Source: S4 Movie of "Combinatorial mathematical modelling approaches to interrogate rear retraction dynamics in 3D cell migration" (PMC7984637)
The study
The authors use Boolean, differential-equation and stochastic models, together with cell experiments, to study how the rear of a migrating cell is pulled forward. One model input is how strongly the stiffness of the substrate is polarised around the cell.

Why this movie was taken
To compare cells in two environments. Left panel (label "CDM"): A2780 human ovarian cancer cells in cell-derived matrix, a 3D matrix of non-uniform stiffness. Right panel (label "Uniform stiff plastic"): A2780 cells on plastic, with no stiffness gradient. No drug or knockdown is mentioned. Whole fields of view are shown, by transmitted-light widefield imaging (20x objective) without fluorescent markers. In each panel five randomly chosen cells are marked by numbered coloured circles and track lines; the colours only tell the tracked cells apart. The printed clock runs from 0 to 960 min; 97 frames, so about 10 min apart. The methods describe manual tracking at 30 min intervals. No scale bar is visible.

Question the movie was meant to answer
How do cell shape, speed and path compare between cells in cell-derived matrix and cells on uniform plastic?

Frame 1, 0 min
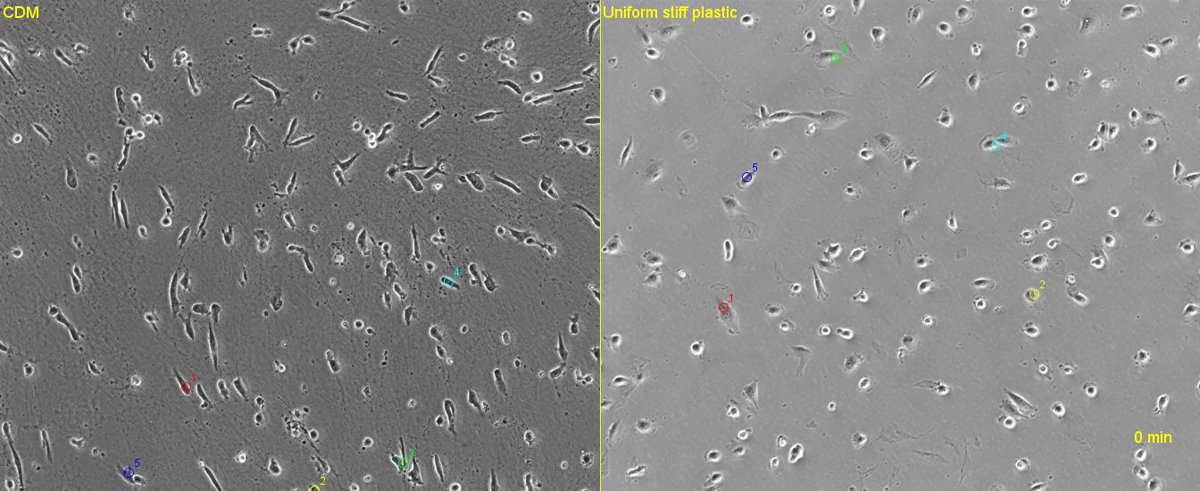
A2780 ovarian cancer cells are about to crawl on two substrates that give them different mechanical information. A migrating cell pushes its front out by actin assembly, grips the substrate through integrin adhesions, and must then release and pull in its rear. Work in this cell type suggests that rear membrane tension is low during movement along stiffness gradients, letting caveolae form there and activate RhoA, whose effectors drive actomyosin contraction. The comparison asks whether a matrix with uneven stiffness sustains that front–rear polarity better than uniform plastic does; neither RhoA nor stiffness is visible here.

In cell-derived matrix, many cells are already polarised along one axis: they are narrow spindles, some tapered at one end and blunt at the other, as in tracked cell 1, and neighbours often lie roughly parallel. Faint streaks in the background run in similar directions, so fibres probably guide them. Other cells are still round, perhaps unattached, dividing or dying.

On plastic, shapes are more mixed and less aligned: many cells are compact and refractile, others are flat with broad or several protrusions, and a few are elongated. A single frame cannot show which end leads, so speed and persistence remain to be seen.

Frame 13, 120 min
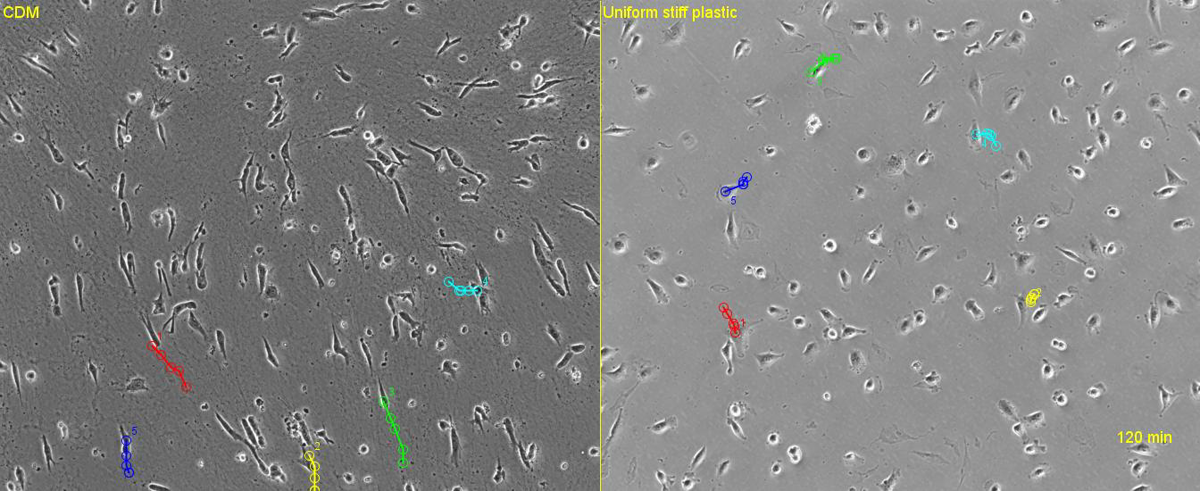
The A2780 cells in matrix turn their elongated shape into directed movement, while those on plastic mostly stay near where they began. Matrix cell 1 answers which end leads: its tapered tip advances and its blunter rear, where the mark sits, follows along nearly the same line with little change in cell length. Its rear therefore releases and is pulled in about as fast as the front extends. Cell 3 behaves similarly and has gone farthest; cells 2, 4 and 5 cover less ground.

All five matrix tracks are longer than the plastic ones if both panels share one scale. Plastic cell 2 merely jitters, cell 4 changes direction, and cell 5 hesitates before a late step. Sustained rear contraction in matrix would fit this, but so would guidance by aligned fibres, and some matrix cells remain multipolar or nearly stationary.

On plastic, one very long cell collapses into a lumpy, refractile mass between 20 and 40 min, probably blebbing and dying rather than migrating.

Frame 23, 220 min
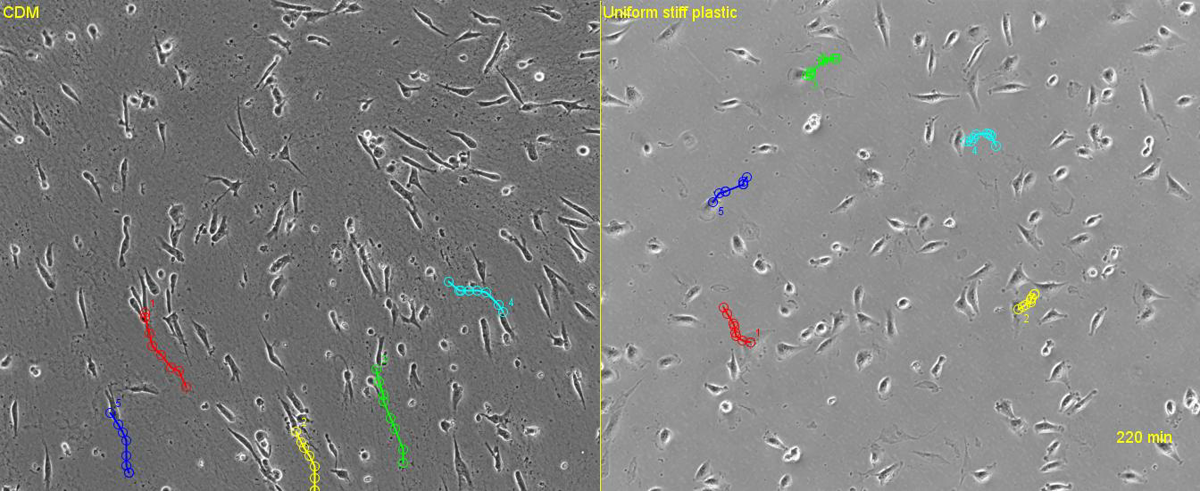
The A2780 cells in matrix keep advancing with their rears in step, while the cells on plastic still cover about half as much ground or less. Matrix cells 1 and 3 slow, but 2, 4 and 5 hold their pace, so all five now move similarly fast. Cell 4 also turns: after its sideways path meets other cells, it pauses, then heads obliquely as a spindle roughly parallel to several neighbours. Fibre guidance probably sets the new axis, though cell contact could have triggered the turn.

On plastic, cell 1 bends its path and cell 4 continues a curved route. Cell 2 now drifts steadily, so "merely jitters" no longer fits. More plastic cells have become elongated, yet the tracked cells gain little speed, so a spindle shape alone is not enough for efficient migration.

Above cell 4, a matrix cell rounds up by 140 min and is paired by 190 min, almost certainly dividing; this explains some of the round cells.

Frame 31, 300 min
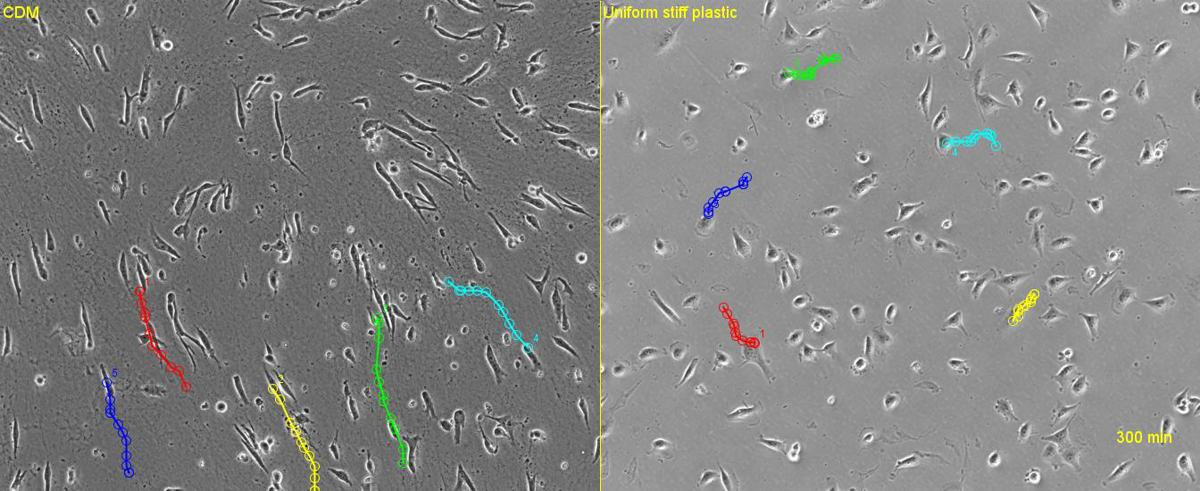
Persistence in the A2780 cells now varies from cell to cell, even in matrix. Matrix cells 2 and 4 keep extending nearly straight paths; cell 4's rear mark follows its spindle body along the new oblique axis, so front and rear stay coupled after its turn. Cell 3 takes a long step by 240 min, then nearly stops among elongated neighbours, where contact or crowding probably holds it back. Cell 1 slows, covering little more than plastic cells 3 and 4. Cell 5 pauses with a forked front at about 240–270 min, then moves on with a single tip by 300 min.

A small obstacle interrupts polarity without reversing it. Above cell 4, a spindle's front runs into a round, stationary body by 220 min; the spindle shortens and folds at 240–260 min, then re-extends beyond the body along its old axis by 300 min, leaving the body beside its rear. Its front and rear therefore keep their identities through the block.

On plastic, cell 1 almost stalls beside a broad, multi-pointed outline, and cell 2 appears to double back. Competing protrusions without one stable rear could explain this, but RhoA activity and tension remain unseen.

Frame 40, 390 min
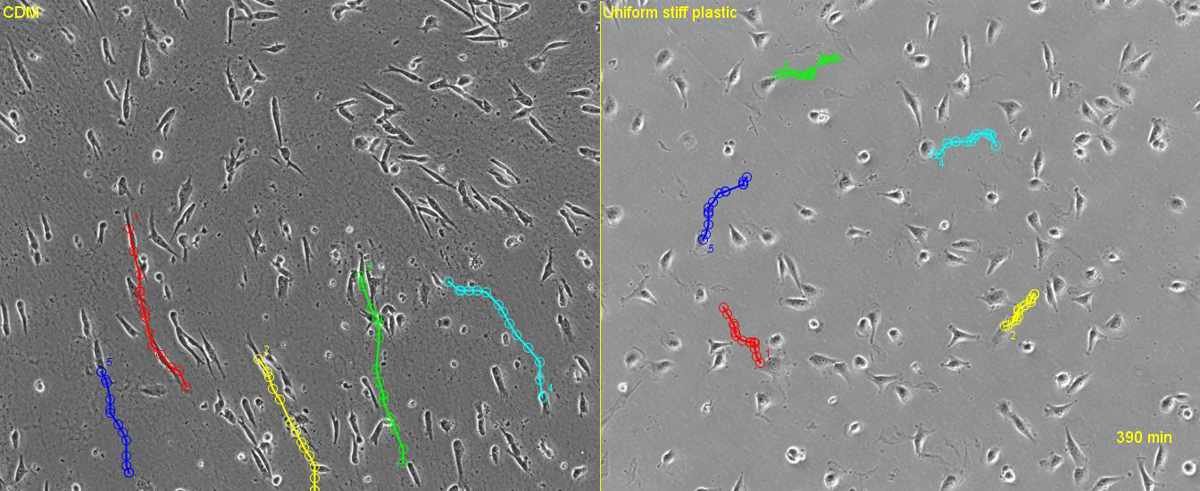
Matrix A2780 cells can regain directed movement after a pause, so stalling does not necessarily end their polarity. Cell 3 leaves its crowded stop by 330 min and follows its elongated neighbours obliquely; contact may have held it back, and the same local alignment may now guide it. Cell 1 speeds up along a nearly straight path. Cell 4 shortens to a compact body around 320–330 min, re-elongates and turns by 360 min: it probably retracts one protrusion and rebuilds its front–rear axis along another.

The contrast between substrates is not absolute: matrix cell 5 creeps, covering less ground than plastic cell 5, which moves steadily along a gentle curve. The other plastic cells advance only short distances.

Not every shortening is retraction. Near cell 4's starting point, a club-shaped matrix cell becomes a lumpy, fragmented cluster by 360 min, probably dying. Farther toward the panel divide, a round cell becomes a pair by 330 min, almost certainly by division.

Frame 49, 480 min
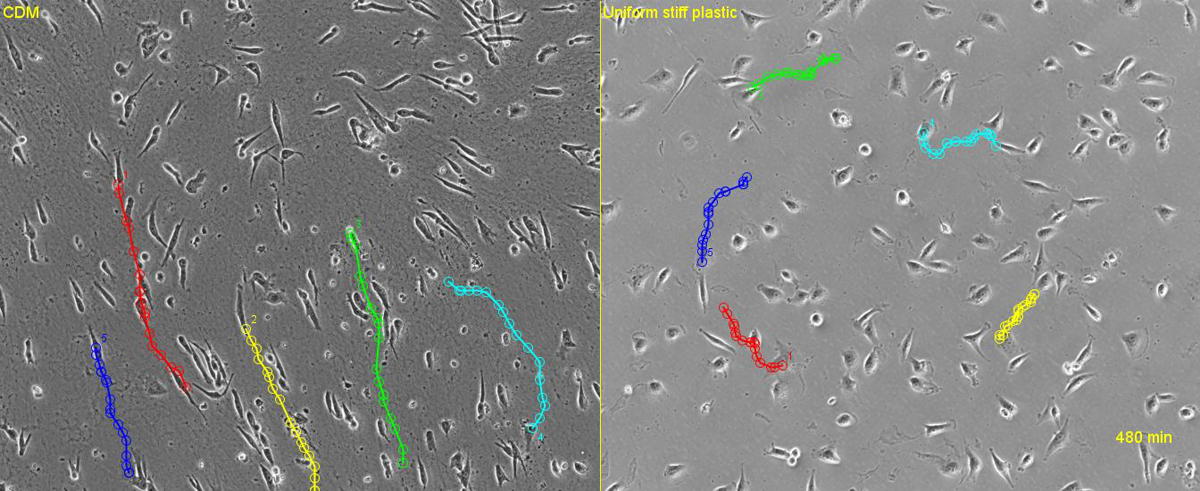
The A2780 cells in matrix show front and rear acting as separable steps. Cell 3 advances quickly to 420 min, then slows as its tip reaches a small, stationary round body. Its rear mark keeps closing in while the front gains little, so by 450–480 min the spindle has become a short, bright body. Rear retraction can therefore outlast front extension. An obstacle probably blocks the tip, though early rounding for division is possible.

Cells 1 and 2 keep their lines, cell 5 creeps, and cell 4 swings into another turn: guidance by the matrix favours an axis but does not lock it. Near cell 4's starting point, a branched cell becomes a spindle by 400 min, as if one protrusion wins and the others retract. The fragmented cluster beside it stays put, supporting death.

On plastic, cells 3 and 5 progress steadily while cells 1 and 4 curve sharply. Cells 3, 4 and 5 now match matrix cell 5, so the substrates differ more in sustained direction than in every cell's speed.

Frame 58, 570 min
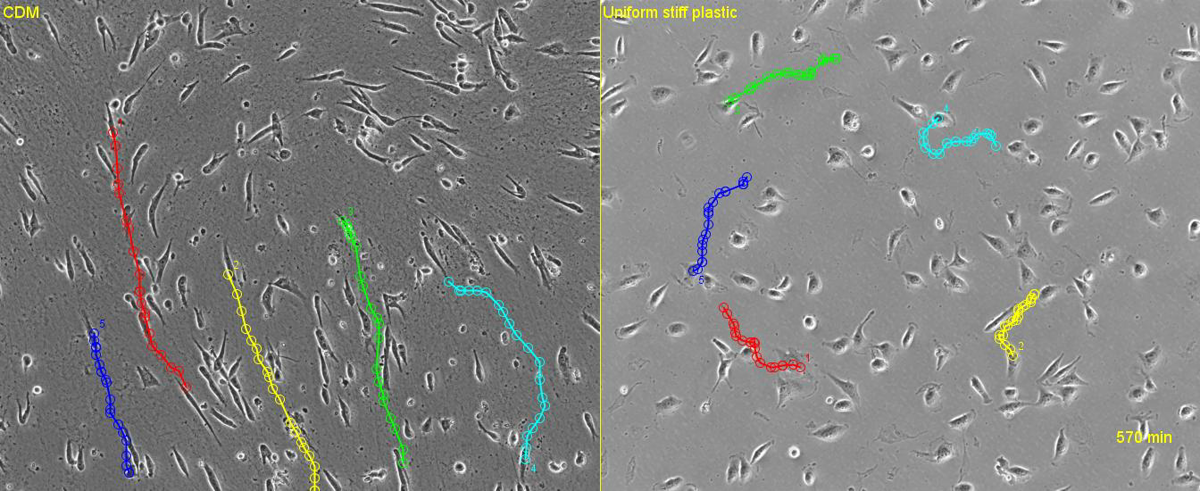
Matrix A2780 cells 1 and 2 sustain the same front–rear axis for another 90 min: each tapered tip advances along the established line and the rear mark follows, so the rear is released repeatedly without the spindle stretching out. Cell 3 stays nearly stalled as a short, bright body, then extends obliquely past its stopping place by 560–570 min. No pair appears, which weakens early division and favours a temporary block followed by a new protrusion. Cell 4 bends again and advances moderately, while cell 5 still creeps.

Beside cell 2, two matrix cells keep changing their outlines, from compact to spiky to an arched pair, yet go almost nowhere. A shared stretch of matrix therefore does not guarantee polarity; each cell's internal state or its contact with the other probably matters.

On plastic, cell 2 turns sharply, cell 4 hooks back towards its earlier side, and cell 5 slows. Cell 3 holds its course, so uniform stiffness does not prevent persistence, but the plastic cells maintain it less often.

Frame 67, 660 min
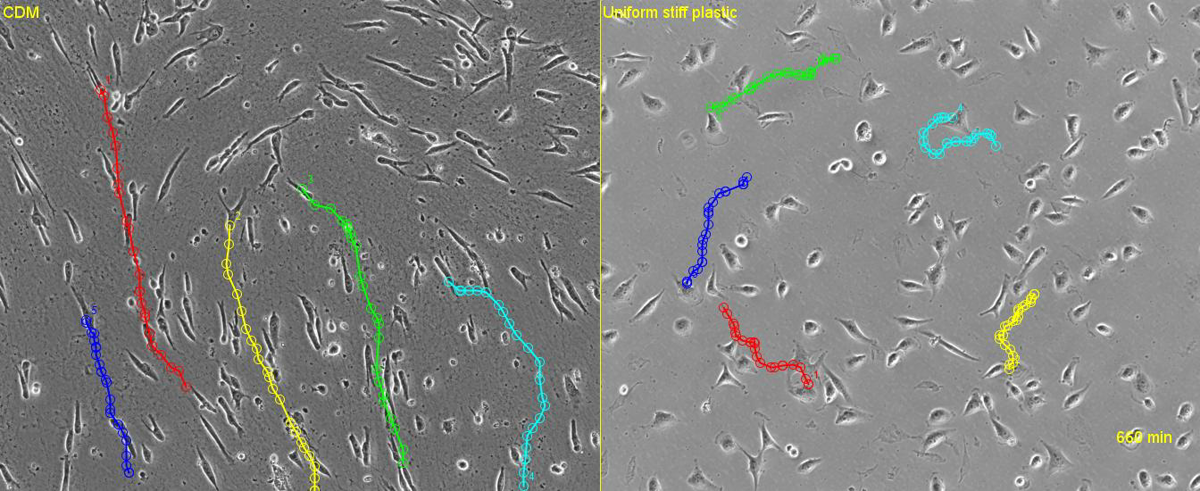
Matrix A2780 cells 2 and 3 now show that the rear can stay committed while the front is still choosing a direction. Cell 2 advances little at first, then from about 630 min its rear mark takes longer steps even as its single tapered front forks into two protrusions by 640–660 min. Diverging fibres or nearby cells may offer it two routes; which arm will win is not yet visible. Cell 3 is again among the fastest: it shortens at 620 min, then re-extends into a spindle along the new oblique axis, further supporting a temporary block.

Cell 1 slows beside a rounded cell, with a two-pronged front at 610–650 min; cell 5 creeps, and cell 4 reaches the edge of the field. The arched pair beside cell 2 separates by 580–590 min. Both partners elongate and move off against the direction of cells 1–3, covering more ground than cell 5, so the end of their contact coincides with renewed migration.

Plastic cells 1–5 make only short advances, with cell 4 continuing its hook. Between cells 3 and 4, a cell that has been round since about 600 min becomes a touching pair at 660 min, almost certainly by division.

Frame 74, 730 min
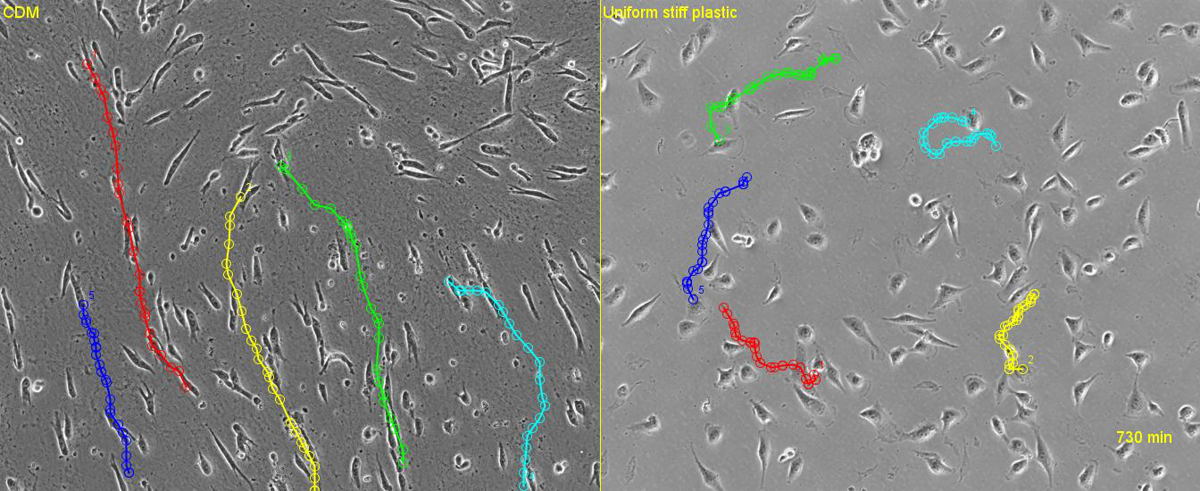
Matrix A2780 cell 2 resolves its choice of direction: by 700 min one arm of the fork is gone and the other, which has touched an oncoming neighbour, has become the new body axis. Its rear advances little until then, and by 720 min it steps obliquely along the winning arm. Losing the competing arm probably lets rear contraction act along one axis again; the rear is thus committed only in part while the front chooses. The branched neighbour becomes a spindle and slides along the chosen arm in the opposite direction, so contact may affect the next step.

Matrix cell 1 resumes its line with a single front, while a round cell beside it becomes a pair by 690 min, almost certainly by division. Cell 3 meets another oncoming spindle head-on at about 670–680 min; the two overlap and cell 3 almost stops from 690 to 730 min. Cell 5 creeps, and cell 4 has left the field.

On plastic, cell 3 finally loses its long-held course, turning almost at a right angle by 700 min. Cells 2 and 5 also turn, cell 1 dithers, and cell 4 moves little. Beside cell 5's path, a round cell becomes a pair by 720 min, almost certainly by division.

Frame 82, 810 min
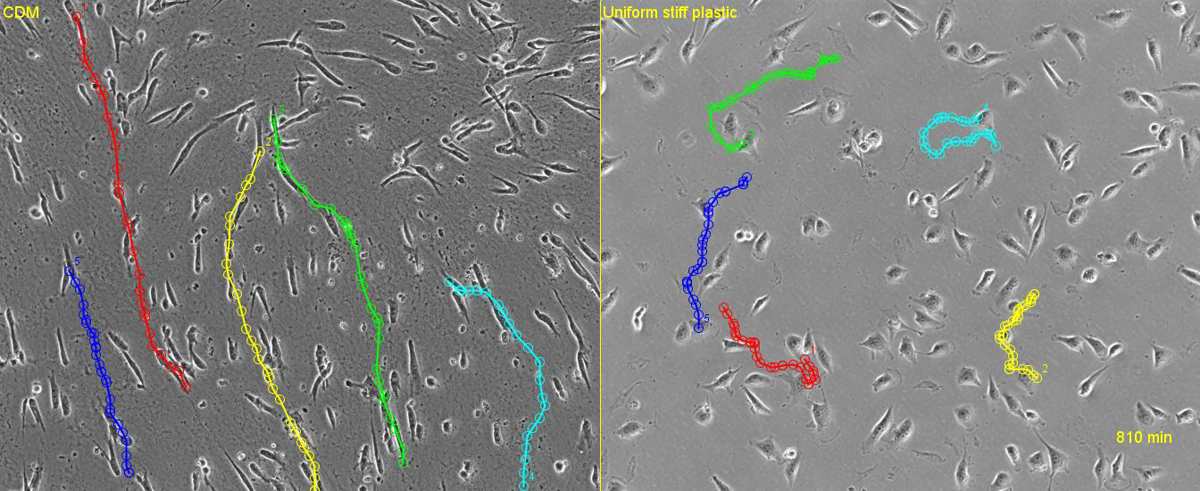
Matrix A2780 cells 1, 2 and 3 make similar net progress and keep rear retraction coupled to migration, while several plastic cells spend their movement on turning. Cell 2's front first reaches a compact neighbour at 750–780 min, then extends past that contact as a long, thin process by 800 min. Its body stretches while the rear end stays put, and the rear then comes forward in one long step by 810 min, as if tension built up before the adhesions let go. Cell 3 starts slowly, then emerges past the oncoming spindle and beyond the crowded spot; the two overlapped so closely that its identity rests on the tracking, but sliding past is the likelier reading.

Spindles now lie on the tracks behind cells 2 and 3, but they are mainly the neighbours those cells met, drifting the opposite way along the same paths. Shared fibres probably let cells use one axis in either direction. Cell 1 reaches the field edge and cell 5 advances more modestly.

On plastic, cell 3 curves round from its earlier turn, cell 1 loops back and cell 4 nears its starting point; cells 2 and 5 move only a little. To the left of cell 1, a round cell at 770 min becomes a pair by 800 min, almost certainly by division.

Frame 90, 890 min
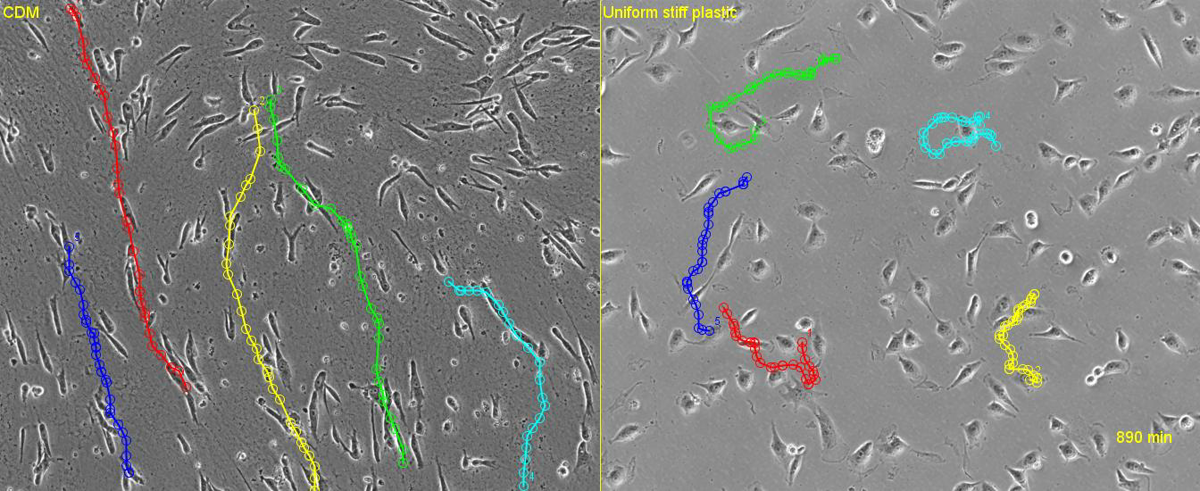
A2780 cell 2 in matrix still advances as a coupled front and rear, although its front is less settled again. It forms a long, straight spindle past the crossing neighbours by 850–860 min; by 880 min its rear mark has followed, and the front is shorter, bent and seems to be splitting. Cell 3 gains less than half as much ground, probably slowed by the crowding, and even the slow cell 5 slightly outpaces it.

A spindle between the tracks of cells 1 and 2 repeats what cell 3 did at 450–570 min. Its front reaches small, stationary dark bodies; its rear keeps coming forward until the cell is short and compact by 860–870 min, while a thin process slips past them, and by 890 min the body squeezes by. Rear retraction can thus continue while the front is held up. Two nearby spindles become Y-shaped, so an elongated cell in matrix can still reopen its choice of direction.

On plastic, cell 1 climbs out of its loop in two short steps by 870 min, while its body rounds up and slows. Cells 2 and 4 stay near their recent positions, cell 3 curls further, and cell 5 edges sideways. Beside cell 2, a rounded cell lengthens into two lobes by 890 min, probably dividing.

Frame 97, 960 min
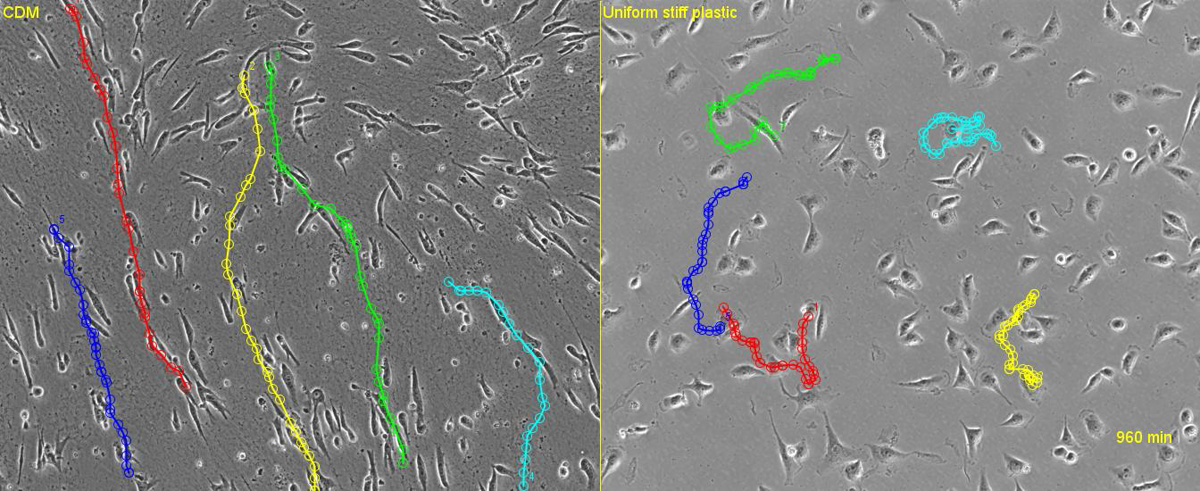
The A2780 cells in matrix finish with front and rear still coupled. Cells 2 and 3 advance about equally; cell 3 gets past its crowding, and cell 2's apparently splitting front resolves into one spindle arching past cell 3. Cell 5 still creeps.

A spindle between the tracks of cells 1 and 2 chooses a new axis by elimination: it is three-pronged at 900–910 min, pulls in its old stalk to become V-shaped by 920, then withdraws one of the two arms by 950. At 960 min it is a spindle across its old axis, its surviving arm leading with a forked tip and a small fragment left behind its new rear. The losing arm's side has become the rear, so rear identity can probably be reassigned. Below it, the cell that squeezed past the small bodies re-extends with two arms by 920 min; by 950 min one lies separate as a small body, possibly a detached fragment.

On plastic, cell 1 nearly keeps pace with matrix cells 2 and 3, while cell 4 re-enters its loop. The lobed cell beside cell 2 becomes a pair, and a second round cell above cell 2 becomes a pair at 920 min, supporting division.

Overall, every tracked matrix cell ends farther from its start than any plastic one, if scales match. Persistent polarity explains much of this, but the movie cannot separate stiffness gradients from fibre guidance.

